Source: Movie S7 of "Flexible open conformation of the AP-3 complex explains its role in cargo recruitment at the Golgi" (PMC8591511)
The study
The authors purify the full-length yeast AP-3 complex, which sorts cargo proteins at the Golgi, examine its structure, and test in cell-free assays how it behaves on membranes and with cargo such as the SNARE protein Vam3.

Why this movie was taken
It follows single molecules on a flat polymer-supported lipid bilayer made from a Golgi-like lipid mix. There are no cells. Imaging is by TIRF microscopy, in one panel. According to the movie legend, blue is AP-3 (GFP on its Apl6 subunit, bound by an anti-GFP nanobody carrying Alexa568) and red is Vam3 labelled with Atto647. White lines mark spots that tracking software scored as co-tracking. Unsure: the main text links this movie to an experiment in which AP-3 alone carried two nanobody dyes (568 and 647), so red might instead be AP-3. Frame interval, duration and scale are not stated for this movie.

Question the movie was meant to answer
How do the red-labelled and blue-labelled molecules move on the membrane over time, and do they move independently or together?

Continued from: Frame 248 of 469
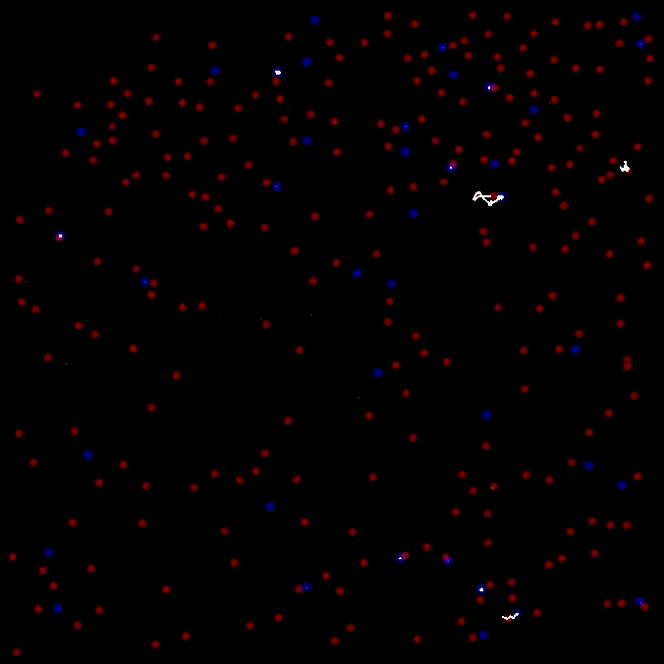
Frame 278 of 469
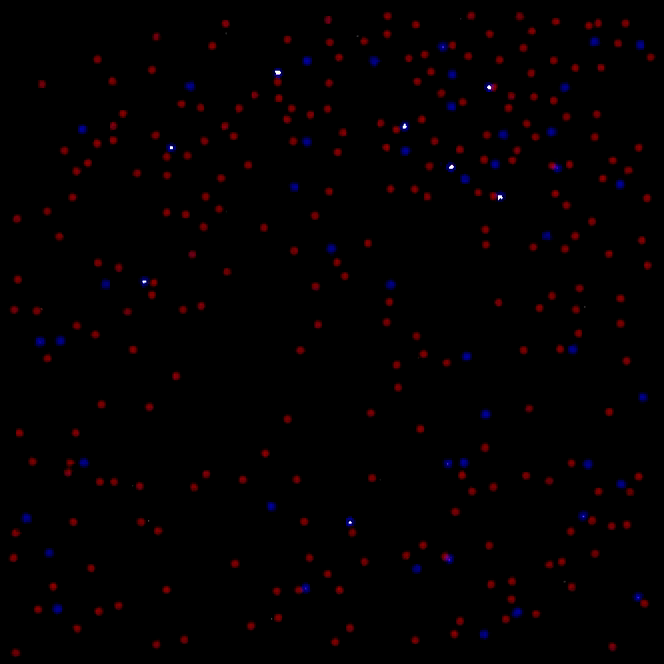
AP-3 is now mostly resting beside 647-labelled molecules, and no extended co-track survives. The hooked upper-right mark vanishes midway, yet its AP-3 and 647 neighbour stay in place and are soon scored afresh as a compact pair. The track broke, not the contact, and the AP-3 is still at the site it has long occupied.

AP-3 also holds left of the mid-field and in the upper centre, where established neighbours become compact co-tracks. New pairs settle in the upper left and lower centre. At another compact upper-right pair, the 647 spot disappears while AP-3 and its mark remain, so that AP-3 is probably held by lipids or another site, unless 647 blinked.

Other contacts are finite. The far-left pair loses AP-3 again, leaving 647, as does a mid-field pair formed during this interval; release or bleaching could explain both. At the lower right, AP-3 stays at the tip of the short path while 647 stays near its start, so that path still shows no shared travel.

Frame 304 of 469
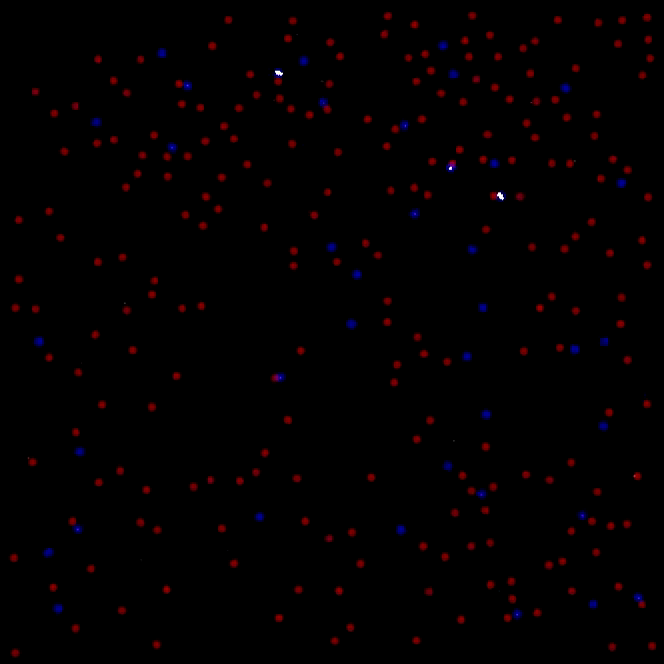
AP-3 and 647-labelled molecules are re-forming contacts at fixed sites, and no co-track makes an extended excursion. The long-held AP-3 in the upper right drops out for single frames early in the interval, each time showing again at the same place beside its 647 neighbour, and is scored afresh. Gaps that short favour dye blinking or missed detection over release, though rapid rebinding at a favoured site is possible. The new track merely thickens with wobble.

Just above, AP-3 outlasts its mark, and a 647 molecule later appears over it to start a new compact co-track. This supports AP-3 having its own hold on the membrane, unless 647 blinked.

Left of centre, AP-3 appears on bare membrane and a 647 shows beside it one frame later, and they stay side by side. A preformed complex, two AP-3 joined together under the alternative dye scheme, or a shared trap would allow this. Meanwhile AP-3 disappears from pairs left of mid-field, at lower centre and, last, in the upper right, leaving 647 each time, by release or bleaching.

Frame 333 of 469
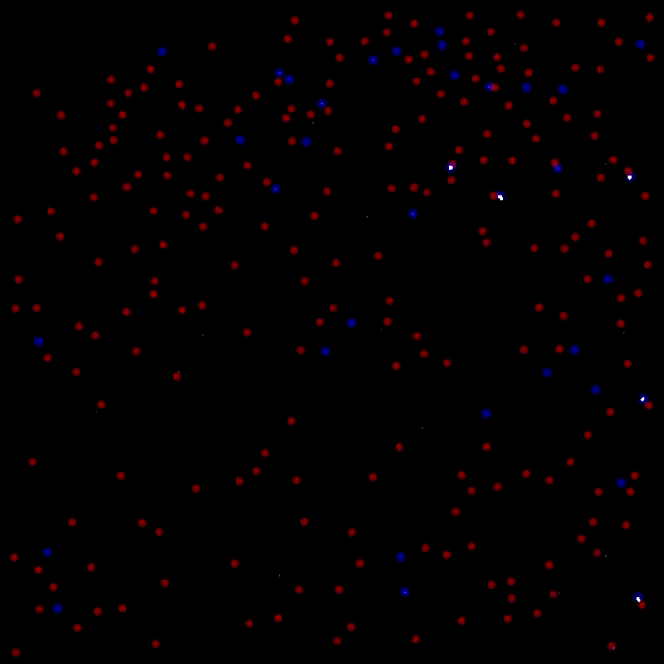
AP-3 is reoccupying a few membrane sites beside held 647-labelled molecules, without taking any extended shared excursion. In the upper right, the AP-3 I described as scored afresh flickers out for one to three frames at a time, always back at the same position, and starts another co-track while its 647 neighbour barely moves. A single blinking 568 dye would do this most simply, though fast rebinding at a favoured site remains possible. Near the top, AP-3 likewise disappears as its compact track ends, then reappears there. Just below, one side-by-side pair persists through most of the interval, now among the steadier contacts.

The left-of-centre pair that had arrived almost together soon disappears, both labels in the same frame, so I was too quick to say they stayed. Joint arrival and loss fit a complex leaving or diffusing off, whether AP-3 with cargo or two AP-3 joined, but chance remains possible.

New co-tracks settle along the right edge as offset pairs. Several others, including pairs at the lower left and lower right, lose AP-3 and keep 647, by release or bleaching.

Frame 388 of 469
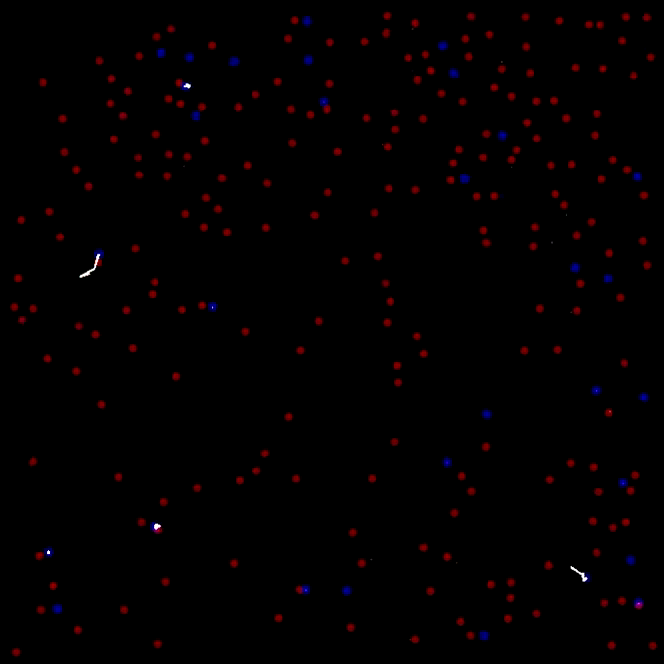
The tracking again draws brief mobile paths, but the visible AP-3 and 647-labelled molecules hold their places. In the upper right, one branching path crosses a resident 647 with no AP-3 on it and is soon gone. At the lower right, a path loops round a held 647, again without AP-3; another runs past fixed neighbours to an AP-3 already resting there. At the right edge, a path folds around a 647 while its AP-3 is missing. Such paths either follow molecules too faint or fast to be drawn, or join stray detections, so they do not show AP-3 circling or towing cargo.

The favoured upper-right site behaves the same way: its AP-3 fades into flicker, its mark then crosses the 647 with no AP-3 showing, and the co-track ends; AP-3 returns there only for short spells. The side-by-side pair I listed among the steadier contacts also loses AP-3 and keeps 647. The latest left-side path runs into a compact pair whose AP-3 never leaves its place.

More convincing as binding, AP-3 lands almost over a resident 647 at the lower left and stays as a compact co-track. At the far lower right, a pair moves into closer overlap and outlasts its track.

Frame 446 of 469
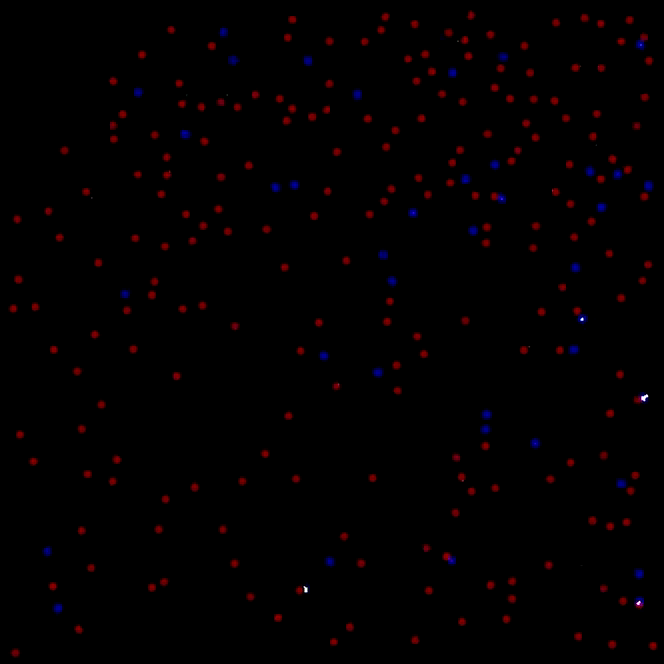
AP-3 is revisiting particular 647-labelled molecules, though some AP-3 holds the membrane with no partner. The lower-left pair I said stayed loses its co-track, regains it at the same place, then loses AP-3 again; the far lower-right overlap likewise lapses and returns. Repeated docking fits both, as would blinking of 568. In the upper right, AP-3 is back beside the same resident 647 at the favoured site. It keeps its place while its mark is drawn out briefly, disappears for a long spell, and is later back.

AP-3 has its own anchorage too. Two molecules in the upper right keep their positions through the second half of the interval, one well apart from any 647, probably through lipids or an unlabelled protein. At the right edge, 647 now overlaps a site where AP-3 earlier sat alone.

A sudden zigzag in the upper right passes a 647 without a visible AP-3 and soon ends, so it does not show shared travel. AP-3 is down to about half its starting number, by bleaching or net release, yet it keeps appearing at places where none was seen before. Irreversible bleaching alone therefore cannot explain the turnover.

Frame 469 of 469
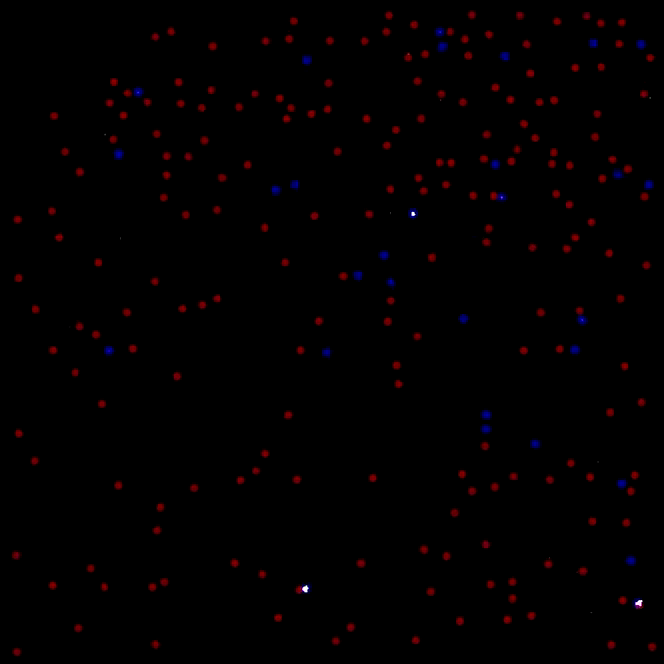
AP-3 ends the movie as it spent most of it, held at certain sites and re-engaging others, with no extended shared journey. In the upper right, AP-3 disappears from beside a resident 647-labelled molecule and is back at the same position at the end, while 647 stays put, as rebinding or 568 blinking would allow. At right-centre, AP-3 instead keeps its place while its 647 neighbour vanishes and returns, so that AP-3 probably has another hold, through lipid or an unlabelled protein, unless 647 blinked. In the upper centre, AP-3 is newly scored as co-tracking without a visibly separate 647; a coincident molecule could be hidden, but the mark alone does not show binding.

The lower-centre and lower-right compact pairs persist, while the right-edge pair loses AP-3. Overall, the populations behave mostly independently, with local, often transient pairing. Stable complexes remain possible, but cargo carried by AP-3 over distance was not convincingly seen.

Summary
AP-3 binds Golgi membranes and recognises sorting signals in cargo tails such as Vam3's. On this cell-free bilayer, both labels begin as sparse separate spots and form no coat (frame 1). By frame 14 most molecules hold their places. Over 50 frames about three quarters of the 647-labelled spots are still occupied, against little more than a third of AP-3 spots, so AP-3 turns over faster: it leaves and reappears while 647 stays. Short moving co-tracks are drawn up to about frame 259 and again from about 323 to 421. They mostly lengthen with no AP-3 visible at the moving tip (about one step in seven has one), or join two AP-3 molecules already in place. The overlapping pair that seemed to step outward at frames 81–96 kept its 647 fixed, and lost AP-3 by frame 248. Around frame 278 compact, nearly motionless pairs dominate, and at frame 469 only a few remain marked. Both populations thin, 647 to about 70% and AP-3 to roughly half, through bleaching or net release, while AP-3 still appears at new places late on. Time per frame is not stated; a companion film of 455 frames is described as 15 s long.

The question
Partly answered. Among visible spots, 647-labelled molecules and AP-3 behave mostly independently: 647 largely holds still, while AP-3 comes and goes beside it (frames 21, 66, 129, 388). Some pairs last, as in the upper-right pair seen at frames 1, 66, 144, 278 and 469, but two immobile neighbours would also pass as co-tracking. AP-3 lies within about a spot width of a 647 slightly more often than when one label is shifted against the other (about 18% against 13–14%), and some of that excess comes from a few long-lived pairs. I saw no visible pair move together. The drawn co-tracks could still follow mobile complexes too faint or fast to be shown as spots, so joint movement is neither shown nor excluded. The identity of the 647 label also limits the answer. If both dyes were on AP-3, a true pair would mean two AP-3 complexes joined, since each has one GFP; other authors summarise this study as finding doubly labelled, slow AP-3 aggregates on cargo membranes (PMC8801477).

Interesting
1. AP-3 holds without a 647 neighbour. One right-centre AP-3 site well clear of 647 is occupied, with short gaps, from about frame 62 to the end; another above it is occupied for most of the movie, with and without 647. Lipids, unlabelled protein or a defect could anchor it. The observation is sure, the cause unknown. Vary Arf1 and phosphoinositides, and compare cargo-free bilayers.

2. AP-3 returns to the same side of the same 647. At lower centre it is present at frames 1, 50, 76, 203, 278, 390 and 469 with a similar offset, and absent at 15, 144, 246, 340 and 408. Gaps last from one frame to more than 30. This could be rebinding at a favoured site or dye blinking; the recurrence is sure. Wash out free AP-3, vary laser power, and use a Vam3 dileucine mutant.

3. The visible 647 molecules barely move. In the companion films, Vam3 alone (Movie S8) shows many wide diffusing tracks, and with unlabelled AP-3 (Movie S9) far fewer (about 48 against 4 long ones at a time), so AP-3 may slow its cargo. But equally still spots are present in the AP-3-free film, so AP-3 does not explain all of them; pinning, or mobile molecules left out of the spot display, may. These are single films. Use FRAP, a labelled-lipid control, repeats and faster imaging.

